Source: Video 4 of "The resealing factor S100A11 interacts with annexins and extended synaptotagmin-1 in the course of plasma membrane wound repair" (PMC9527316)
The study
The authors rupture the plasma membrane of single cultured human endothelial cells with a laser, film the response, and ask what the calcium-binding protein S100A11 and its possible partners do in repair.

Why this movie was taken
It is one of a pair of wild-type EA.hy926 cells (a HUVEC/A549 fusion line), one wounded with 2.5 mM extracellular calcium and the other with the calcium chelator EGTA. By list order this file should be the EGTA one, but the numbering in the supplement is inconsistent, so the medium is unsure. The only marker is FM4-64, a dye in the medium that cannot cross intact membrane and fluoresces strongly in lipid membranes; signal inside the cell reports dye entry. Single panel, 'red fire' colour scale (brighter means more dye). The white triangle marks the wound site. Confocal, 820 nm ablation at the cell edge at t = 0, 120 frames, 1.89 s each; printed clock -00:02 to 03:43 (min:s). Scale bar probably 10 µm, as in the matching figure.

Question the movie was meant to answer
After a laser wound, where does the dye appear in the cell, and how does its signal change over time?

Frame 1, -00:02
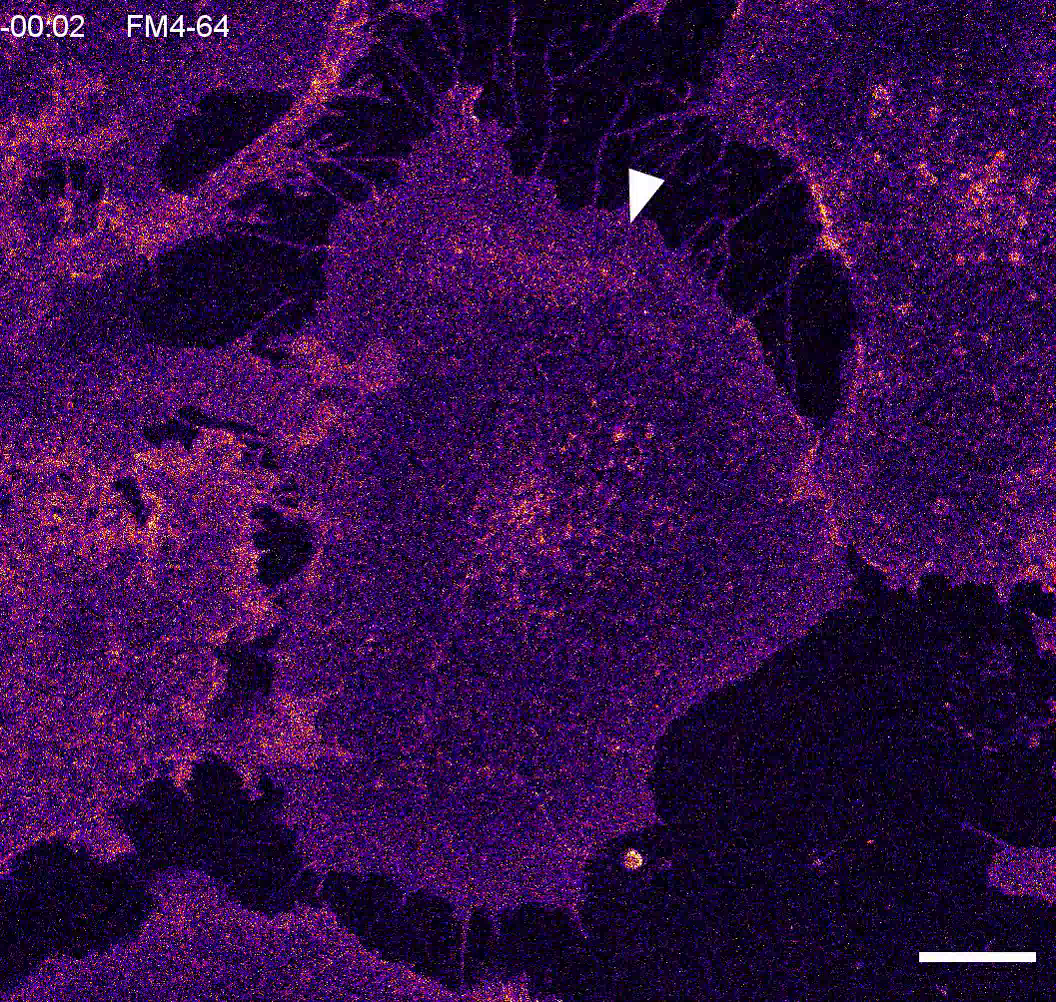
The endothelial cell at the centre is intact, spread thin on its substrate, and its plasma membrane still keeps FM4-64 out of the cytoplasm. The dye fluoresces once it inserts into lipid, so the cell gives only a weak surface signal, while the cell-free gaps stay dark. The signal is not quite even: a broad band a few micrometres behind the margin to be wounded is already about a tenth to a third brighter than the cell's other margins, probably ruffled, thicker or overlapping membrane, so later gain there must be judged against it. Thin membrane processes, probably retraction fibres or filopodia, span the gaps to neighbouring cells, and brighter patches at some contacts are probably overlapping membranes. The grainy spots near the cell centre are most likely endosomes that took up dyed surface membrane before wounding, so they need not mean a leak.

The laser is about to hit the free margin marked by the triangle, where the edge is still continuous and carries no bright deposit. A hole there would let dye reach the inner leaflet and internal membranes, such as the ER, which hold far more lipid than the surface. In other cells, calcium entering through a wound recruits annexins and S100 proteins and drives membrane fusion and actin remodelling that reseal it. If calcium is present, dye entry should therefore slow and stay limited; if EGTA has removed it, entry should continue and spread. This frame cannot tell which medium was used.

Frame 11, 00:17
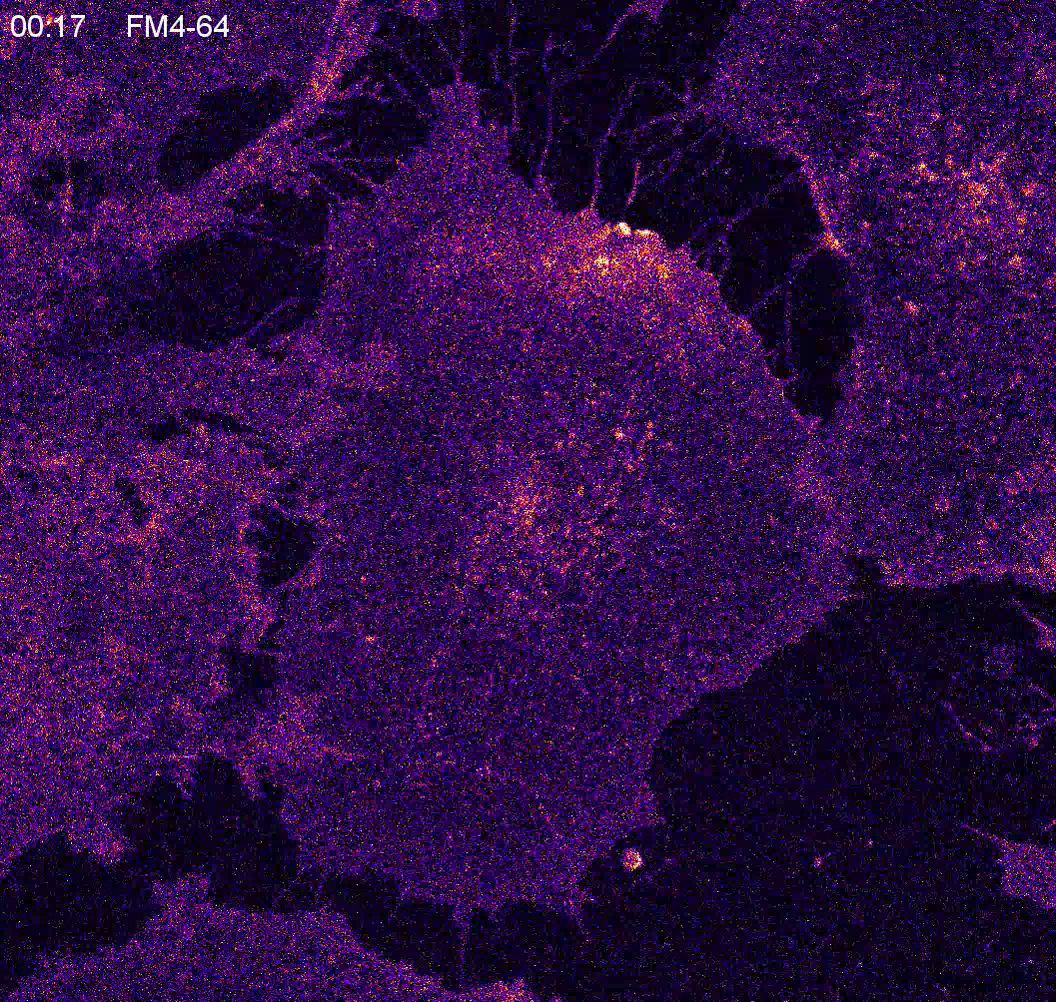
The laser has opened the endothelial cell's margin, and FM4-64 is entering and labelling membrane inside. Two bright beads sit on the wounded edge at 00:01, probably torn membrane that has crumpled or vesiculated and now exposes more lipid to the dye. A diffuse signal then grows behind them, fast until about 00:07–00:09. This order fits entry through a hole followed by binding to the inner leaflet and peripheral ER.

From about 00:09 to 00:17 the membrane nearest the hole gains only a little more, but label keeps advancing: along the margin toward the cell's pointed tip, down the opposite flank, and 10–15 µm inward. The cell as a whole therefore goes on gaining dye while the nearest membranes approach saturation, and local slowing is not a sign of closure. The cell centre hardly changes yet, as expected if membranes trap dye on its way inward, and the neighbours dim slightly, so general extra staining is not the cause. In other cells with calcium, laser holes close within about 5–7 s (PMC7895973); the spread still under way at 00:17 suggests this one has not, though dye already inside could carry some of it.

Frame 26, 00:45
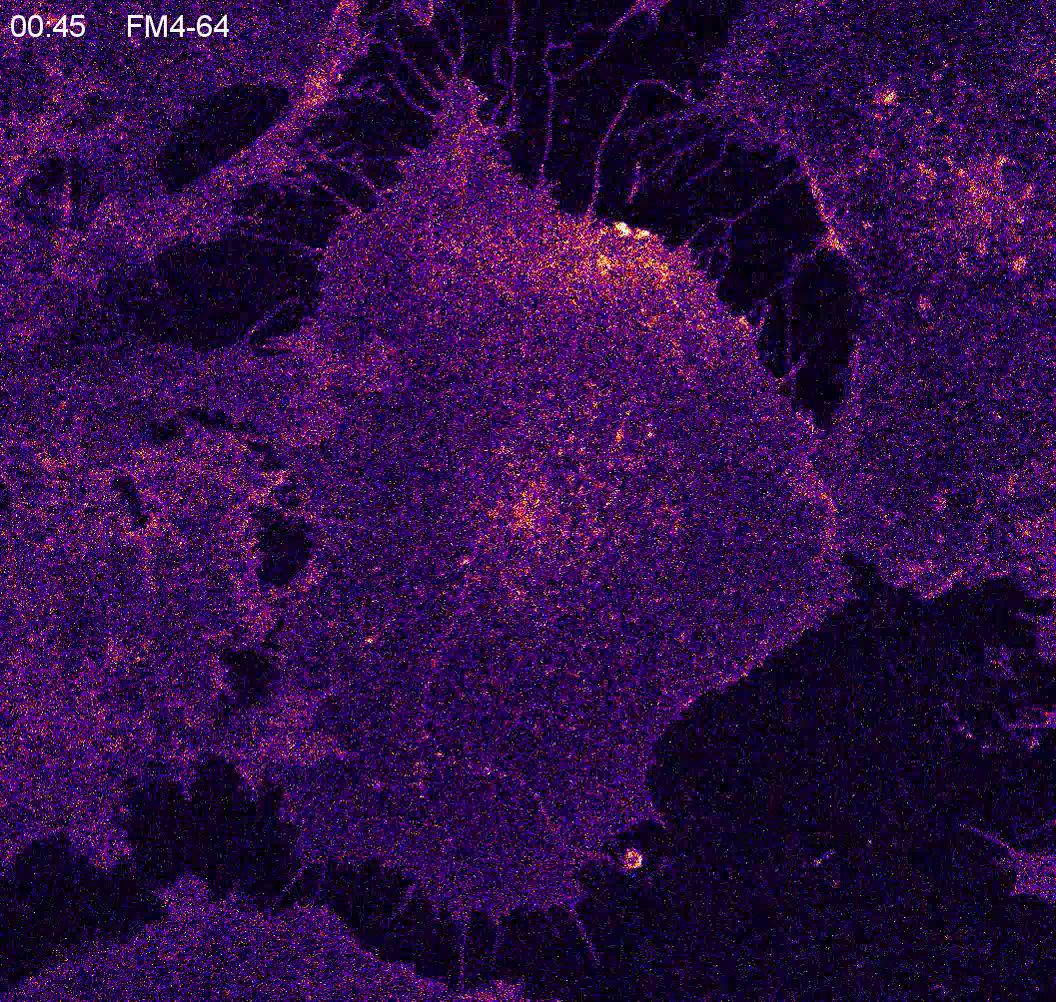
The wounded endothelial cell keeps accumulating FM4-64 at an undiminished overall rate; what changes is where the dye goes. The membranes just behind the hole brighten only slowly, while the pointed tip and both flanks gain strongly and the perinuclear region begins to brighten from about 00:25. Label now reaches 25–30 µm from the wound, but the half of the cell farthest away shows no gain. The nearer membranes were labelled before the farther ones, so dye is probably entering at the hole, filling nearby inner leaflet and peripheral ER, and then moving on by diffusion. The neighbours show no comparable rise, so this is not general extra staining. Redistribution of dye already inside would not raise the whole cell's signal this steadily, which leans toward a hole that is still open; endosomes could add to the central gain.

The bright beads stay on the edge and enlarge slightly, without visible inward pulling or shedding. Near the pointed tip and along the lower edge, the margin draws back slightly in places and becomes spiky, exposing thin, probable retraction fibres. Calcium-driven contraction or EGTA-weakened adhesion could both cause this.

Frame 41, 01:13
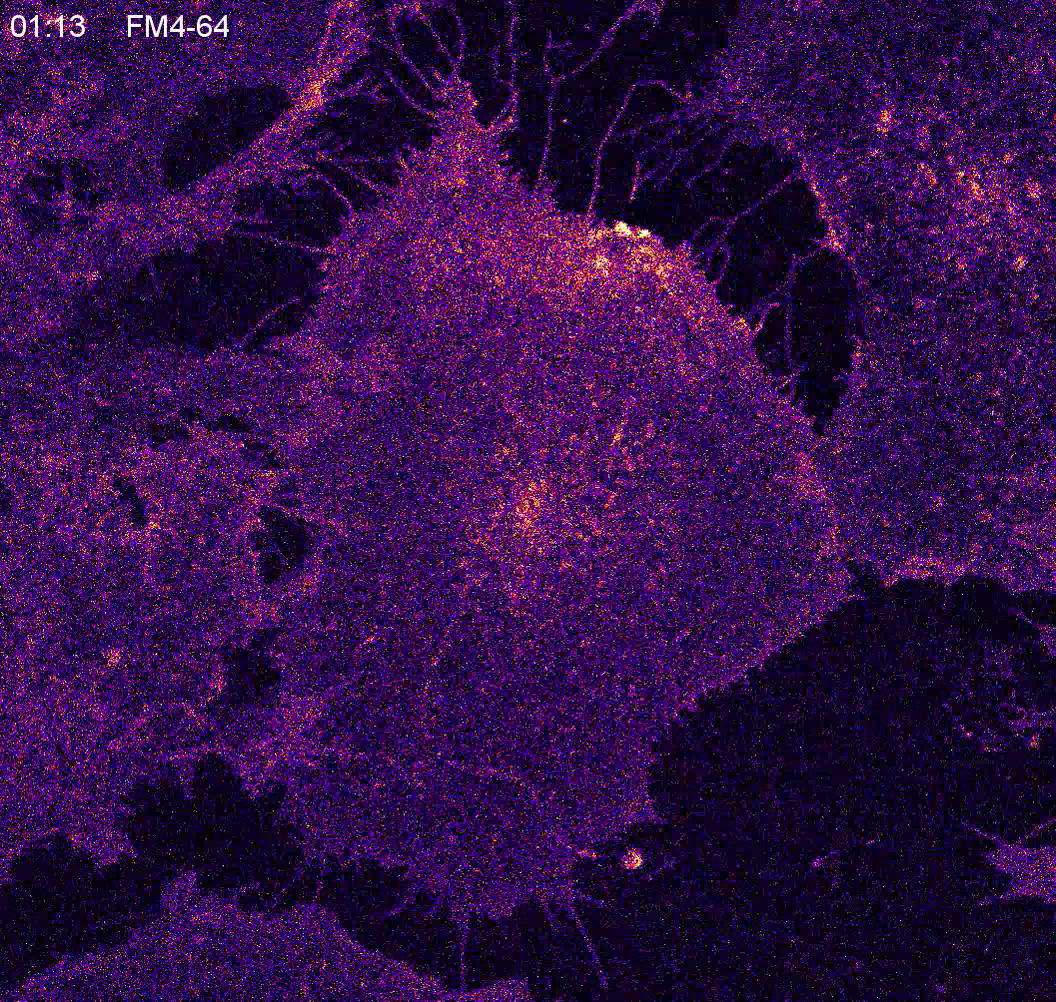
The wounded endothelial cell is still gaining FM4-64 almost as fast as before, now mainly away from the wound. The membranes behind the hole gain very little, so the local ER and inner leaflet are probably close to saturated. The pointed tip, upper half and perinuclear region keep brightening, and from about 00:55 the half of the cell farthest from the wound begins to rise too, while the neighbours stay level. The cell as a whole is now about a fifth brighter than just after wounding. Dye moving from a full zone to an empty one would drain the first; it does not drain, so new dye is probably still coming through the hole. Resealing is therefore unlikely to be complete, and the gradual filling reflects slow passage through dye-binding membranes, not necessarily a small hole.

The bright beads remain at the wound edge, with no visible shedding or uptake. The margin becomes more serrated near the tip and far from the wound, where thin fibres lengthen as the lower edge draws back slightly, probably from adhesions that still hold. Beside the cell's lateral corner, a small gap narrows from about 00:55 as the neighbour's thin margin advances. Contraction or EGTA-weakened adhesion could explain the withdrawal.

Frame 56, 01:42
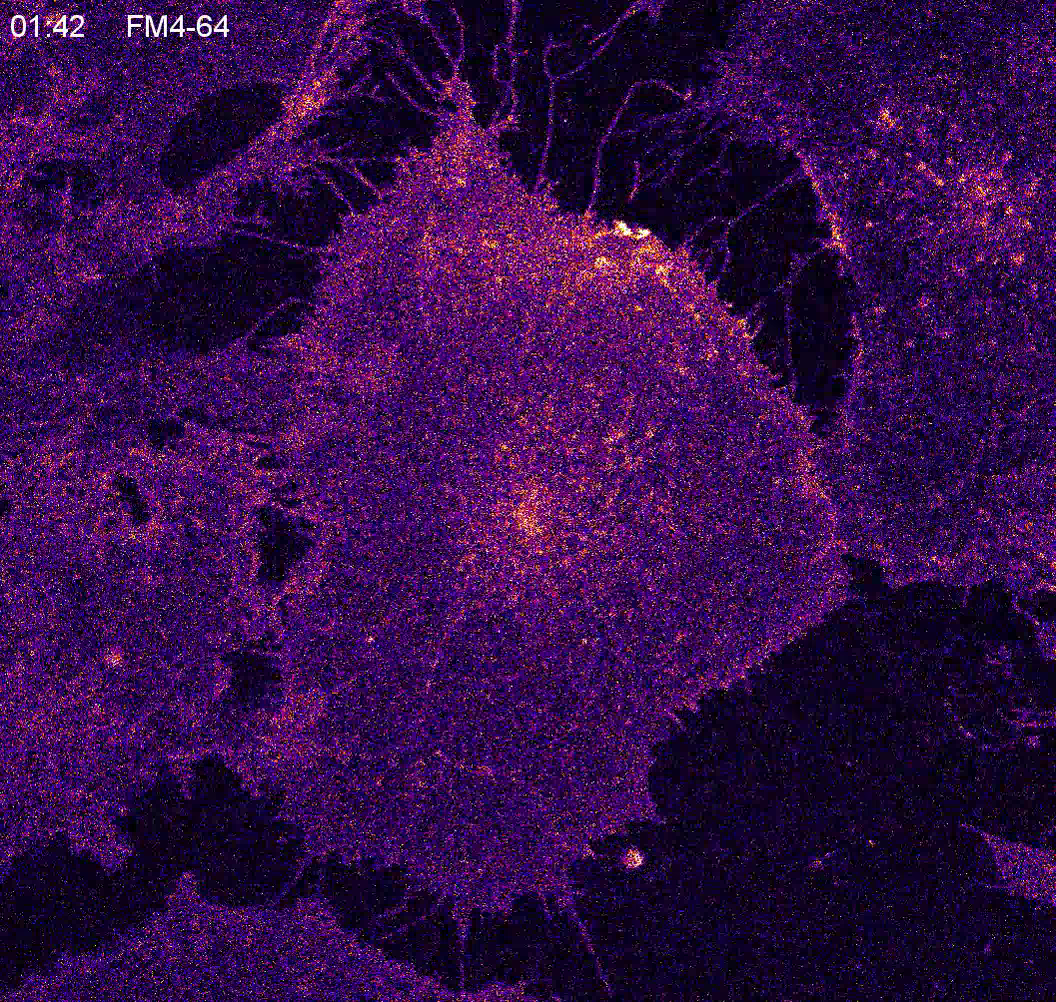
The wounded endothelial cell continues to fill with FM4-64 while the membranes at the wound hold steady. The zone behind the hole stops getting denser and looks patchier by 01:42, as small clumps appear farther down the flank. The perinuclear region, pointed tip, upper half and the far half of the cell all brighten clearly, and the neighbours do not. The cell's total label is therefore rising, by about a quarter since just after wounding, without loss from the wound zone. Redistribution through connected membranes such as the ER must be spreading the dye, but it cannot by itself raise the total in this way, so continuing entry through an unsealed hole is the better explanation. The beads stay at the edge without clear shedding or uptake.

The margin becomes more finely serrated along the upper flanks. The small gap beside the lateral corner reopens to about the size it had before 00:55 as the neighbour's margin withdraws again, so this contact is probing back and forth, not simply failing. Gaps bordering the unwounded neighbours do not widen, so they give no sign of a general loss of adhesion.

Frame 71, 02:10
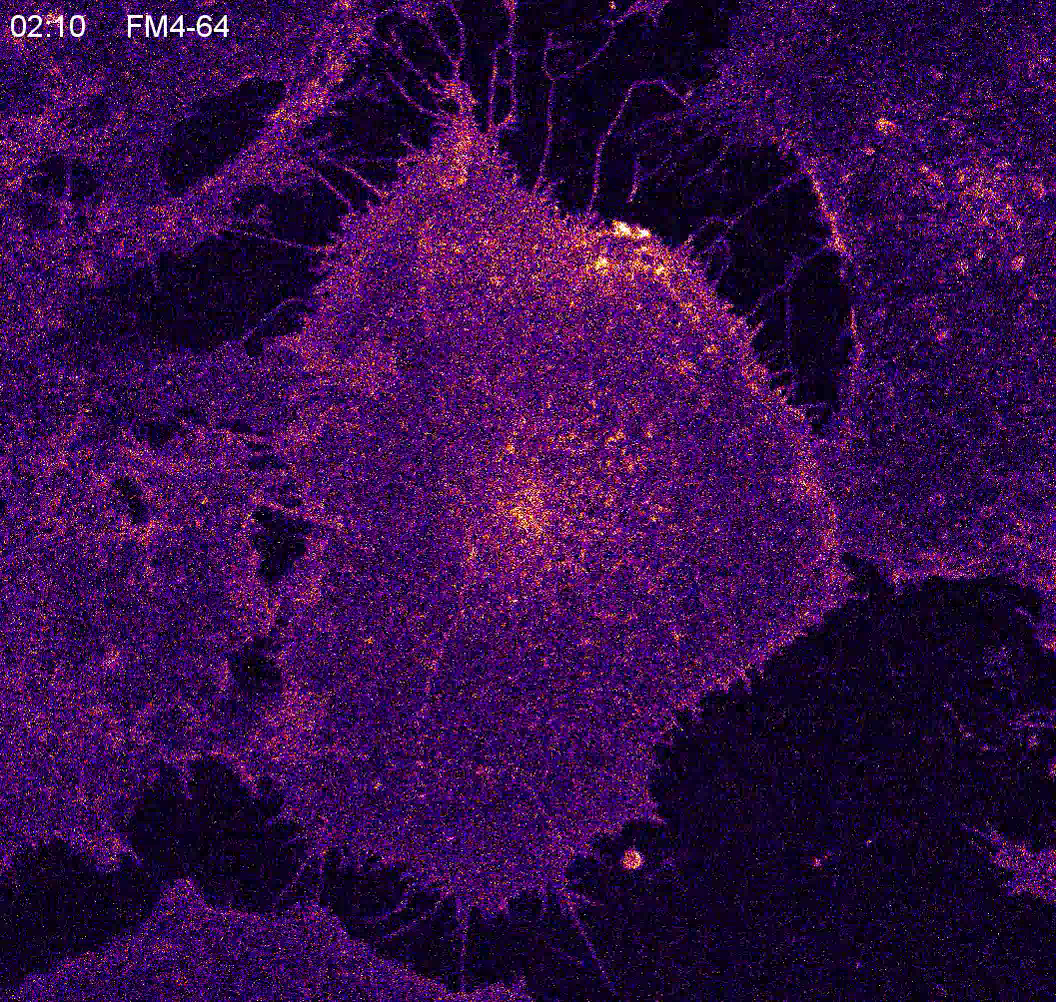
The wounded endothelial cell is still gaining FM4-64, now mainly in its interior and far half. The perinuclear region brightens fastest, the upper half and the cytoplasm farthest from the wound keep rising, and the whole cell is now about a third brighter than just after wounding, while the neighbours stay level. The zone behind the hole neither gains nor fades, so it is probably passing dye onward as fast as it receives it. That pattern fits continued entry into the ER and other internal membranes through a hole that has not sealed. Wound-triggered endocytosis, or contraction that thickens the cell centre, could add to the central gain but would not explain the rise at the far side.

Small puncta stand out between the wound and the cell centre, and clumps sharpen along the wounded flank, where a faint line begins to join them. These are probably ER or endosomes now bright enough to stand out. The beads remain on the wound edge, with no clear shedding or uptake. Short spikes sharpen along the wounded flank; some mark slight withdrawal and others reach beyond the earlier edge, so retraction fibres and new filopodia probably both occur. The contacts and gaps change little.

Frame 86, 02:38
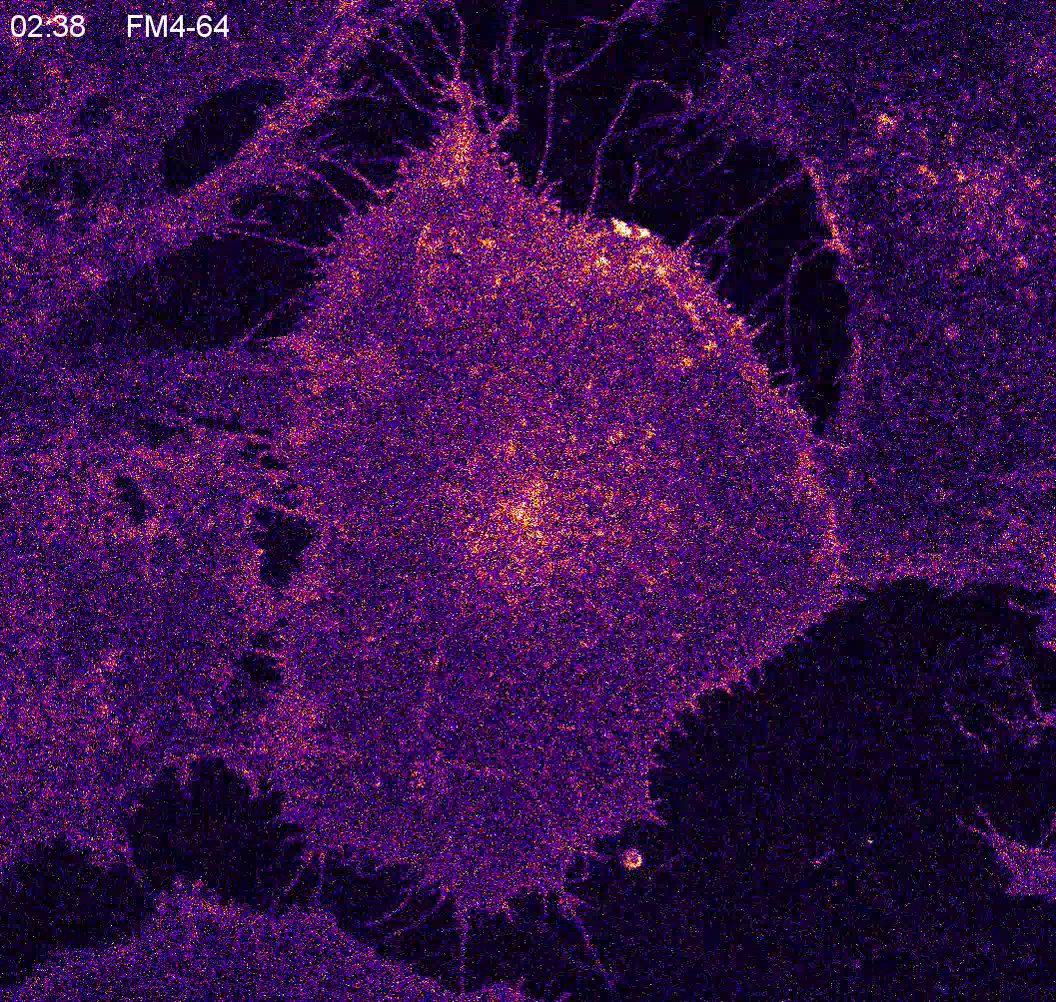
The wounded endothelial cell keeps filling with FM4-64, and more of the label now stands out on discrete membranes. The perinuclear region brightens as fast as before and the far half continues to rise, while the zone behind the hole stays level and the neighbours do not change. This steady gain, more than two minutes after wounding, supports a hole that is still letting dye in. Clumps sharpen just behind the wound and along the adjacent flank, and small puncta and a thin curved line become clearer toward the pointed tip. The puncta are probably endosomes, or ER that is fragmenting or swelling; dye alone cannot separate these. The beads still sit on the edge and enlarge a little, without clear shedding or uptake, so torn membrane there is probably still binding dye or being added to.

At the lateral corner, the small gap narrows from about 02:14 and is nearly covered by 02:25, as the neighbour's margin spreads flat across it and meets the wounded cell; it remains covered at 02:38. That neighbour is still protruding, probably by actin-driven lamella growth, so loosening there is reversible. Overlap need not mean restored cadherin adhesion, however.

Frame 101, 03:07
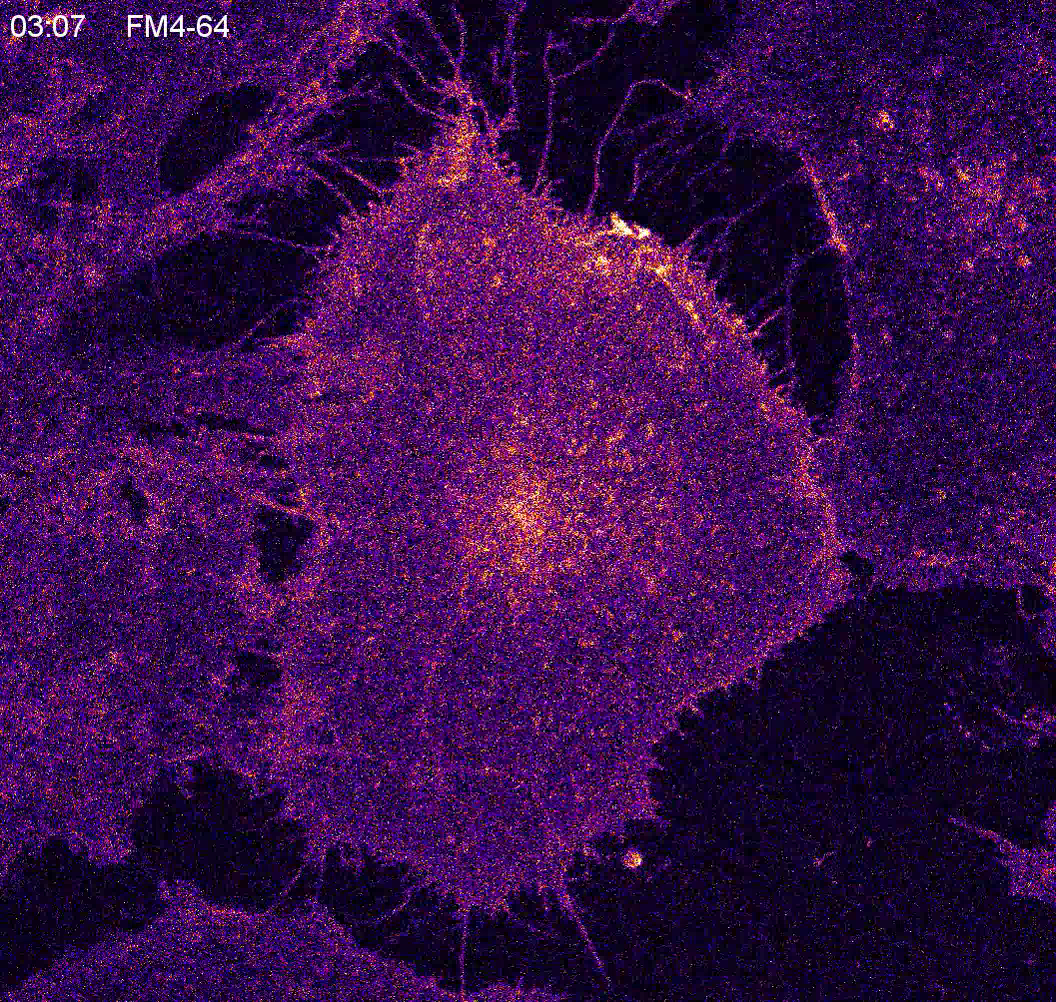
The wounded endothelial cell is still gaining FM4-64 throughout: the perinuclear region grows broader and brighter, and the cytoplasm beside it and in the far half fills at much the same rate as in the previous half minute, while the neighbour beyond the wound stays level. The zone behind the hole also gains slightly, so no part of the cell is paying for the gain elsewhere. Dye is probably still entering through the unsealed wound and reaching more ER and perinuclear membrane. One clump between the flank and the cell centre fades between about 02:50 and 03:00, but the other clumps, the line along the wounded flank and the curved line toward the pointed tip persist. Most of this labelled membrane is therefore lasting structure, and the lost clump may have dispersed or moved out of the focal plane. The beads enlarge again and bulge slightly outward, as if membrane were still collecting there, without clear shedding or uptake.

At the lateral corner, the gap begins to reopen by about 02:48 and is partly open at 03:07, so the neighbour's advance did not build a lasting contact there. Weak cadherin adhesion under EGTA would fit, but so would ordinary lamella protrusion and withdrawal, or pull from the wounded cell.

